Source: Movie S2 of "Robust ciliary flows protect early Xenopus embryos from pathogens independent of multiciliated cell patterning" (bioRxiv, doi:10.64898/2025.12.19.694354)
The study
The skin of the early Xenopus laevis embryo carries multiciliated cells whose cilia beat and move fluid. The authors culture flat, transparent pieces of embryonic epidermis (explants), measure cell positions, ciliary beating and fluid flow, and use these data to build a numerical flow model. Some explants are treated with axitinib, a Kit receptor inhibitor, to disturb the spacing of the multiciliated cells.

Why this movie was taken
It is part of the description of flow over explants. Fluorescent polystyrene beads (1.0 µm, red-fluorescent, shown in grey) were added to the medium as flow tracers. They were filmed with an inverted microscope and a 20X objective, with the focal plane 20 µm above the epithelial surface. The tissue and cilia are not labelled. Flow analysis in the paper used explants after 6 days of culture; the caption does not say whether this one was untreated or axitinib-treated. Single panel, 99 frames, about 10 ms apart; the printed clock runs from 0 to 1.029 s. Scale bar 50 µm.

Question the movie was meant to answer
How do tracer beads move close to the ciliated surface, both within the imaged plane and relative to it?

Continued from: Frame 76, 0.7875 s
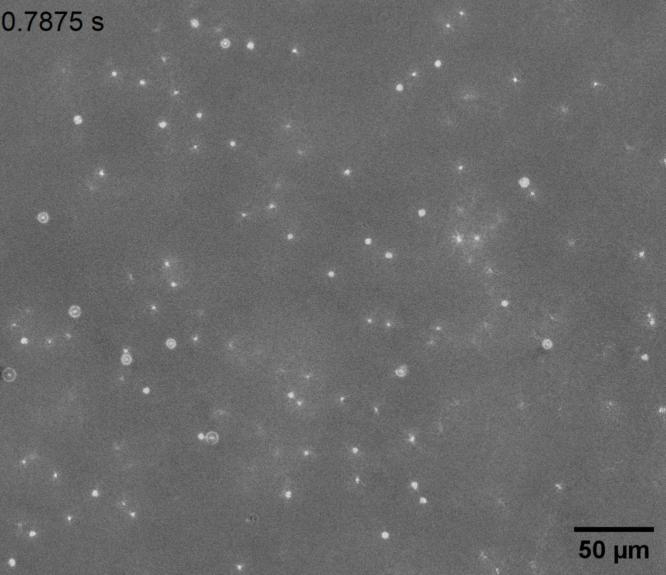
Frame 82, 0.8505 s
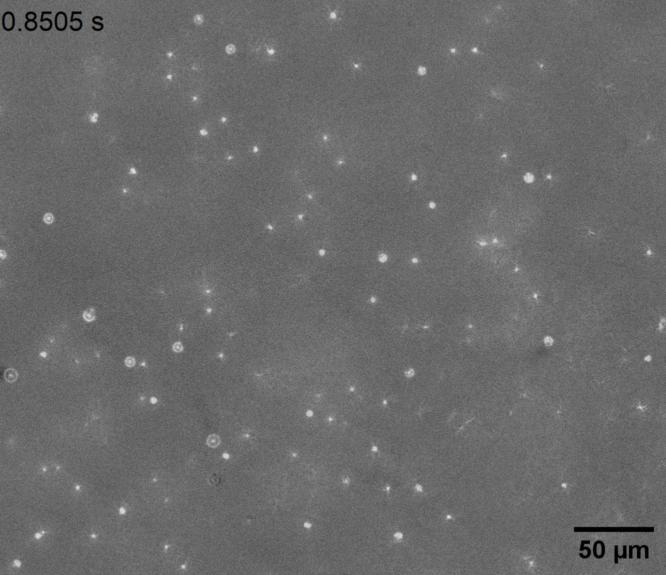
The ciliated skin splits its stream near the centre, supporting the divide suggested in the last note. Of three discs within about 45 µm, the lower-lying path carries one obliquely along one arm of the fan, another drifts about 8 µm into the opposite arm, and the bead between them turns gradually until it runs straight down the middle. Neighbouring ciliated patches probably beat in different directions, although height differences could contribute.

The shared push at 0.77 s has faded: its two main beads now average only 200–300 µm/s, and one opens into a larger disc. A neighbour about 30 µm away peaks near 900 µm/s around 0.805 s. About 110 µm farther on, a disc tightens to a point as it rises from roughly 150 to nearly 600 µm/s at 0.825–0.83 s. Pulsing thus remains staggered, though the last bead may also have entered a faster layer.

Shear persists: the lower-left bead passes its ring, advancing about 20 µm to the ring's 2.

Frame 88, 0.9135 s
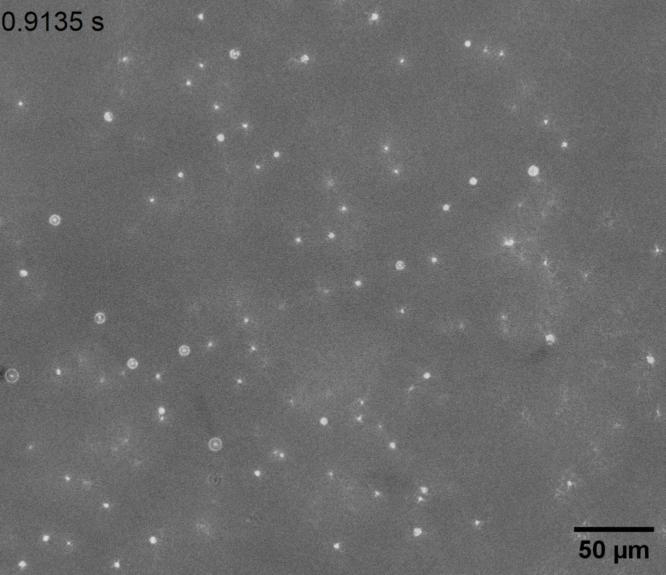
The ciliated skin's drive near the centre stalls briefly and then resumes. In the right-hand arm, a bead runs at about 1,000–1,200 µm/s until 0.8715 s, drops to 200–300 for 20 ms, and lurches again to about 600–700 by 0.903 s. Another bead, 75–95 µm away toward the lower left, follows nearly the same pattern, slowing to about 200 and then reaching nearly 900. Renewed pushes after only 30–40 ms come sooner than the 55–60 ms rhythm of the first reversing bead, so they are probably not the same cilia's next stroke; each bead may have drifted under another patch or changed height. Beads between them vary less, so their shared timing may be coincidence.

In the upper right, another bead peaks near 1,000 µm/s around 0.89 s, during that lull. It covers about 33 µm while shrinking from a broad disc, so staggered drive and a height change may both contribute.

Shear persists: the right-hand-arm bead overtakes a disc about 16 µm to its side, advancing 37 µm to its 8, though lateral variation may contribute. Near the divide, a disc opens into a ring and drifts at only about 170 µm/s.

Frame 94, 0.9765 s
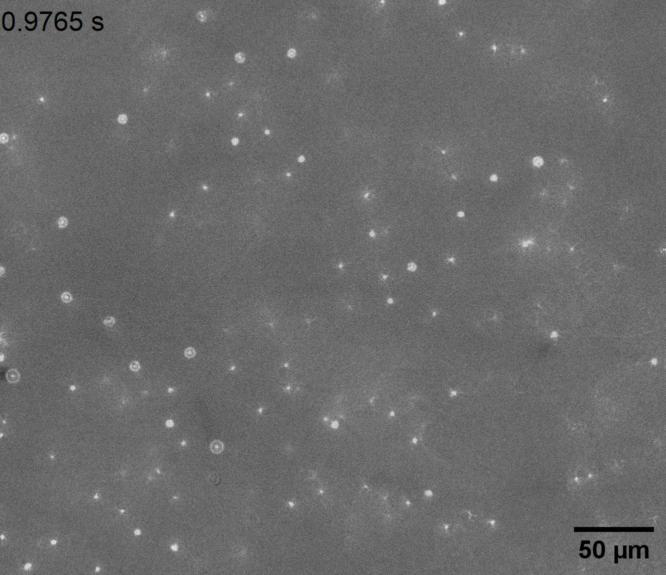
The ciliated skin now carries fluid backward at a new site, so reversal is not confined to the lower-left stream or the upper centre-right. In the upper part of the field, one bead jumps about 10 µm in 10 ms, then returns almost to its start over 50 ms as it opens from a point into a disc. Another, about 60 µm away, retreats about 11 µm over 40 ms, also opening, then edges forward. A disc between them creeps ahead 4 µm. A retreat of 40–50 ms still fits within one beat of about 55–60 ms, so alternating strokes could explain it. Yet neither bead has gained ground over the interval, so the net drive here is weak or reversed, and a local recirculation is also plausible, with vertical exchange delivering beads into return flow.

Around the centre, one bead peaks near 900 µm/s at about 0.95 s. The one behind it rises from 250 to nearly 1,000 µm/s some 20 ms later at almost the same place, suggesting either a new push or a narrow fast zone. At the left, a point opens into a ring and slows from about 900 to 100–300 µm/s, again fitting entry into the slow layer.

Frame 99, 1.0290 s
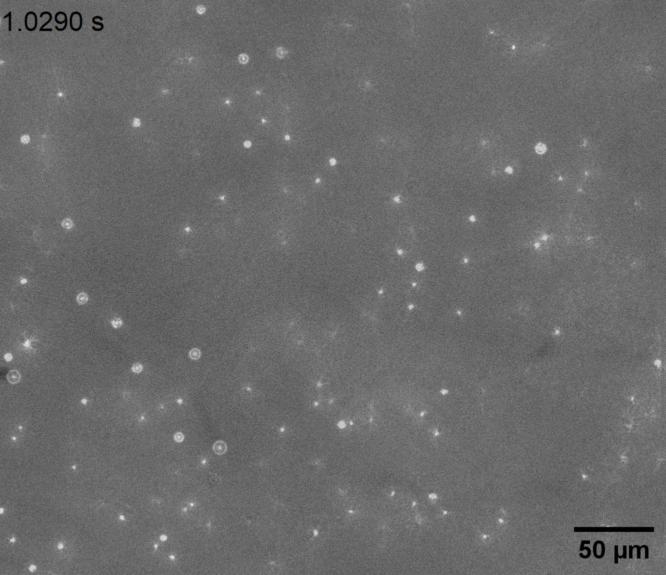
The ciliated skin ends the movie still pushing most fluid forward while carrying some back. In the lower-left stream, a bead retreats about 12 µm over 40 ms, opening into a ring, then turns forward in the last 10 ms as another passes it, advancing about 27 µm. This again suits alternating strokes, with opposed flow probably at different heights. In the upper field, the bead that had just returned to its start pauses, slips back another 5 µm by about 1.02 s while opening into a ring, then starts to turn forward. Its neighbour loses another 7 µm. Two backward bouts separated by a pause or a small advance suggest that the beat is superposed on a slower return flow: together they last about 100 ms, nearly two beats, favouring local recirculation there.

Drive is steadier near the centre, where one bead holds about 500–700 µm/s. Shear persists: a point closes from about 32 to 15 µm on a disc that moves only 5 µm, and large lower-left rings shift 1–3 µm.

Over one second, the tracers show directed, pulsed, sheared transport, with focus changes supporting vertical exchange. Nearly all beads that went backward were discs or rings, so that side of focus is probably the ciliary side, though the vertical direction is not proven and the positions of the ciliated cells remain unresolved.

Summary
Multiciliated cells in this skin explant drive the water above them. Their cilia are invisible, so beads report the work. Viscous fluid has almost no inertia, so flow should track ciliary force closely.

Beads stream together from the first 50 ms, far beyond Brownian motion, at about 290 µm/s (median; half lie between 170 and 410). They form a fan whose local directions are much the same in the first and last thirds of the movie. Paths divide near the centre (clear at 0.77–0.85 s), probably because neighbouring ciliated patches beat in different directions. The push is local and pulsed: some beads rise from a few hundred to about 1,000 µm/s or more and slow within tens of milliseconds (0.27–0.315, 0.48–0.4935, 0.77 s). Across many beads, speed fluctuates mainly at 17–18 Hz, close to the 16–18 Hz ciliary beat in the companion movie of an explant. Beads within about 15–30 µm share this rhythm; beyond about 80–100 µm they do not, so patches are probably not in step.

Fast beads repeatedly cross slow rings (0.32–0.37, 0.85 s), revealing fast and slow layers. Beads also change focus as they travel, and some move backward (0.06–0.16, 0.50–0.68, 0.91–1.03 s). The skin therefore transports water forward while shearing it and probably mixing it vertically.

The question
The movie answers this partly. Within the plane, the answer is clear: beads follow a directed but fanned stream, with beat-rate pulses, brief reversals and large speed differences between overlapping tracers (0.0525, 0.3675, 0.4935, 0.5355 s). The lower right holds few beads and stays poorly sampled.

Relative to the plane, beads very probably cross it. Points open into rings and rings tighten to points (0.105, 0.147, 0.252, 0.6825 s), sometimes in opposite directions among neighbours, and often with a change in speed. Focus alone gives neither the sign nor the size of vertical motion. Nor can the movie show where flow goes relative to the unlabelled multiciliated cells, or whether treatment affected it.

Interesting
1. Discs and rings move at about 100–160 µm/s, against about 300 for compact beads, and nearly all beads that go backward are discs or rings; blurred starbursts keep pace with the stream. The ring side of focus is therefore probably the ciliary side, where recovery strokes reach and fluid near the surface is slow. Moderate confidence, because depth is uncalibrated and slow rings could also lie in lateral lulls. Calibrate ring size against height, or track beads in 3D.

2. One lower-left bead, probably the same throughout, shuttles with forward turns about 45–55 ms apart (0.50–0.68 s), then tightens to a point and is swept away (by 0.735 s). It may feel alternating effective and recovery strokes, then escape by changing height. Moderate confidence: the rhythm fits the beat, but sampling is coarse. Image labelled cilia and beads together at higher speed, and compare frequencies.

3. In the upper field, two beads about 60 µm apart lose ground in two backward bouts over about 100 ms (0.91–1.03 s), opening into discs or rings, with a pause or small advance between. This suggests local recirculation with the beat superposed, perhaps between ciliated cells. Low confidence. Map multiciliated cells under the flow, and compare control with axitinib-treated explants to see whether such returns follow cell spacing.

